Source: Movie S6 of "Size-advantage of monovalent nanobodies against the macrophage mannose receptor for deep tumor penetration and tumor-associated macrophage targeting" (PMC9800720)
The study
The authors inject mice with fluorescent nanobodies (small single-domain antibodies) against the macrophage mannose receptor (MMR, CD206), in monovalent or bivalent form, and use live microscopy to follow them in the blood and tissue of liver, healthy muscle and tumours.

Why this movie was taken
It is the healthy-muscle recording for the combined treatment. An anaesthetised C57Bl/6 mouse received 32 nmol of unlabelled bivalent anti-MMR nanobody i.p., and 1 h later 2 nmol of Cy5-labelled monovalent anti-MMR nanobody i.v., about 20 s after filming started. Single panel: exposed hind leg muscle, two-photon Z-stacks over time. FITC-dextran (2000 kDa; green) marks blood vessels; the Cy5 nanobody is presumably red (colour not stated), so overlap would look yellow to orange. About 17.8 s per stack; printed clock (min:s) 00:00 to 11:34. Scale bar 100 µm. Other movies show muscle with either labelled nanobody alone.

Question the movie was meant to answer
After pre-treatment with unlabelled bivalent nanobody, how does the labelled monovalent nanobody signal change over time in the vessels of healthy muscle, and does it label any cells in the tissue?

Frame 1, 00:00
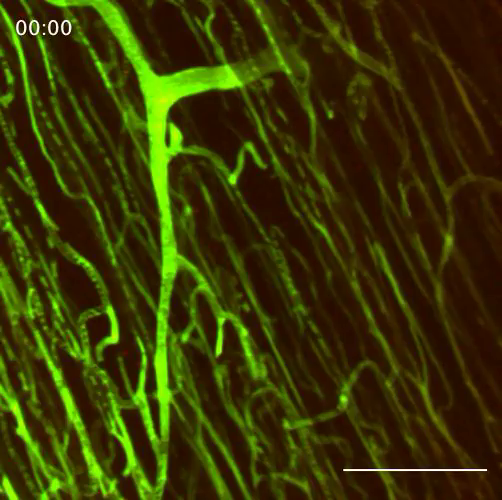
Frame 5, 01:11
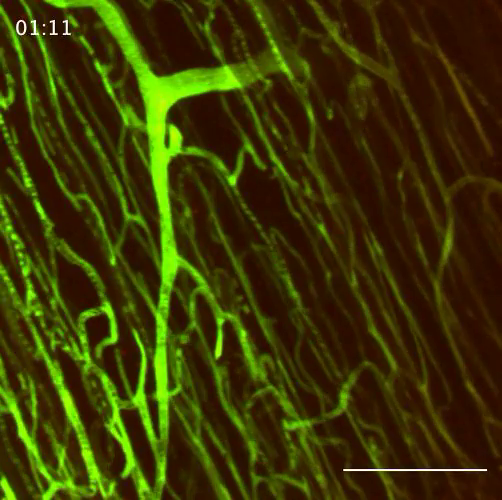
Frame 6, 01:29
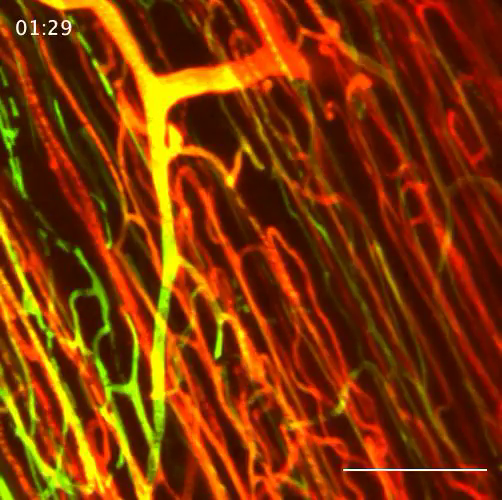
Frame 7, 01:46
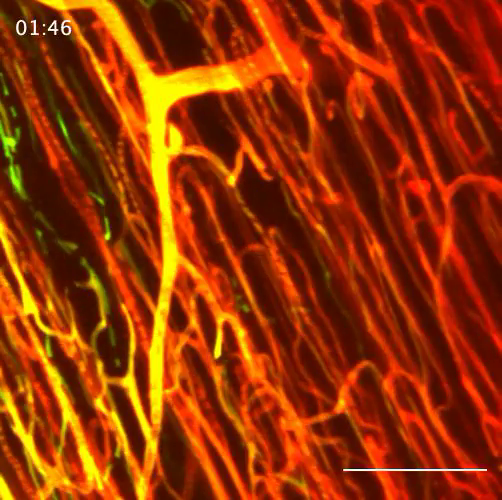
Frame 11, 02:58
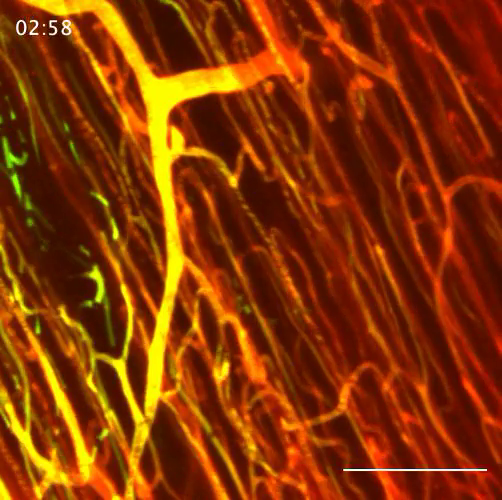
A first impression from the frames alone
A fibre strip slides along its own axis against the large vessel and partly returns; its capillaries stall while displaced and refill as it comes back. Seen: the fork's branch point moves along the fibre direction through frames 6-12, stays displaced to about frame 30, then moves partly back by frame 40. By eye the total travel is roughly 20-30 µm, more than the single-step shifts in the notes suggest. The upper bifurcation and the large vessel's small side spur hardly move, so this is shear between neighbouring tissue and not whole-field drift. The fork's arm is kinked while displaced and straighter at the end. The stalled, tracer-free fragments lie in this strip, and its network looks continuous again by frames 38-40. Established: muscle capillaries become more tortuous as fibres shorten, and stretch or compression can slow their flow. Inference: a slow local contracture and relaxation, or passive recoil after a twitch at injection, reversibly kinked or stretched these capillaries. The notes treat the movement mainly as a nuisance, but it may be the cause of the stasis.

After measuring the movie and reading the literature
Muscle strip shortens and its capillaries empty
In one of three muscle movies (one event), a strip of living mouse muscle about one or two fibres wide shortened by about a third for several minutes while most of the field stayed nearly still, capillaries in its middle emptied or failed to fill with tracer, and length and filling partly returned; what caused what is untested.

This is one event, in 1 of 3 muscle movies. Sarcomere length, depth and blood speed could not be tested, so the cause is inferred.

The movement is real, larger than the first reader thought, and of a different kind. The fork's branch point is still for five stacks. It then moves 11.6 µm in the stack in which tracer arrives, about 46 µm by frames 27-29, and about half of this is undone by frame 38. The motion follows the fibre axis and is confined to a narrow band that widens downward; most of the field hardly moves. Drift cannot do this.

It is not a slide. A fragment in the upper strip travels about 30 µm the opposite way and mostly returns; the distance between the two ends falls from 197 to 134 µm and recovers to 178. Kymograph correlation gives the same convergence and divergence, although upper-strip matches are weaker, the lane just to the right is uncertain, and two fragments near the strip's right edge do not follow. The large vessel beside the strip bends outward by about 5 µm and mostly returns. I infer a local contraction of about one or two fibres that relaxes. Tilting in depth may contribute.

Emptying overlaps this strip only in part. At frame 7 tracer is nearly absent from about 32 µm of mid-strip while almost all other lanes fill. Vessel area in the region falls by half and recovers about halfway, while a control region changes little. But the strip's right edge and the fork itself carry tracer while moving, so displacement alone does not stop filling. Onset of motion and emptying share one 17.8 s interval. Later, lengthening starts at frames 29-30 and refill at 32-33, which favours the fibre acting on its capillaries. A shared trigger or vessel closure first is not excluded. Refilled vessels carry less tracer than the trunk, so refilling is shown and through-flow is not.

Neither of the other two muscle movies shows such motion, although both animals were injected. Movie S5 has tracer-poor capillaries without motion, so contraction is not required for stasis.

The passages of the paper that I read do not mention it; Figure 3A prints the displaced vessels without comment. Contraction knots with local ischaemia are a published idea, and reversible contracture is known under cooling. My searches found no live record of one focal contraction with its own capillaries. It is a new case of a known kind, and a warning for tracer kinetics. The raw second-harmonic signal could settle it.

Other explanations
1. Axial slide or passive recoil (the first reader's title): against, the two ends converge then diverge. 0.05.
2. Stage drift or global registration error: against, only this band moves; the paper's correction is a 3D drift plugin, where used. <0.02.
3. Tilt or depth change: a 32% foreshortening needs about 47° of tilt, roughly 145 µm of depth over 197 µm (inference). The methods state a sum-slice projection. The vessel that ends bluntly at frames 34-38 could be leaving the stack. Full explanation 0.08; a contribution is likely, and untestable without the raw stacks.
4. Vessel closure first, ischaemic contracture second: both begin within 17.8 s, and ischaemic contracture normally takes far longer (established); lengthening seems to lead refill. 0.12.
5. A shared cause such as injection pain, cooling, drying, pressure or laser or dissection injury, with emptying and shortening both secondary: not excluded, about 0.25. The 70% recovery argues against terminal hypercontraction.
6. Nanobody effect: no vehicle movie; 0 of 2 other injected muscle movies, though neither had the combined treatment. 0.03.

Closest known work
Nearest opened: PMC3440564 (passages read), a review of myofascial trigger points. It describes contraction knots as fibre segments with extremely contracted sarcomeres and larger diameter, says capillary flow is temporarily obstructed during contraction and recovers on relaxation, and proposes that contractures compress capillaries. Same: focal shortening, swelling, local flow loss. Left as new: only a live view of one such candidate event with its capillaries emptying and refilling; the passages read contain none.
PMC8271258 (passages read): cooling-induced calcium rise and contraction in rat muscle in vivo at about 5°C; cites reversible cooling contracture. Differs: imposed deep cooling, no capillary filling linked to one fibre in the passages read.
PMC7187339 (opened): review of motion artefacts in multiphoton intravital imaging; only cardiac contraction came up.
PMC12662791 and PMC11186745 (not opened; abstracts): stimulated contraction under intravital microscopy, measuring arterioles.
From memory, untested: sarcomere length alters capillary geometry, and tetanic contraction stops flow.

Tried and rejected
Whole-field drift: rejected by block matching. Pure axial slide: rejected by opposite motion of the upper strip. Two other fragments did not follow the hook: 'topdot' jittered and ended at -20 µm, 'frag74' drifted to -19 µm from about frame 20. Both sit at or near the strip's right edge; frag74 lies where a blood-column end advances. I did not use them as tissue markers, but they do not support the downward motion. Interval-by-interval deviation was uninformative for Movie S4, whose straight vessels match ambiguously, so consistency-checked tracks were used. Red/green ratio was not used to date reflow: red saturates early and varies across the field. Red-cell speed cannot be measured at 17.8 s per stack.

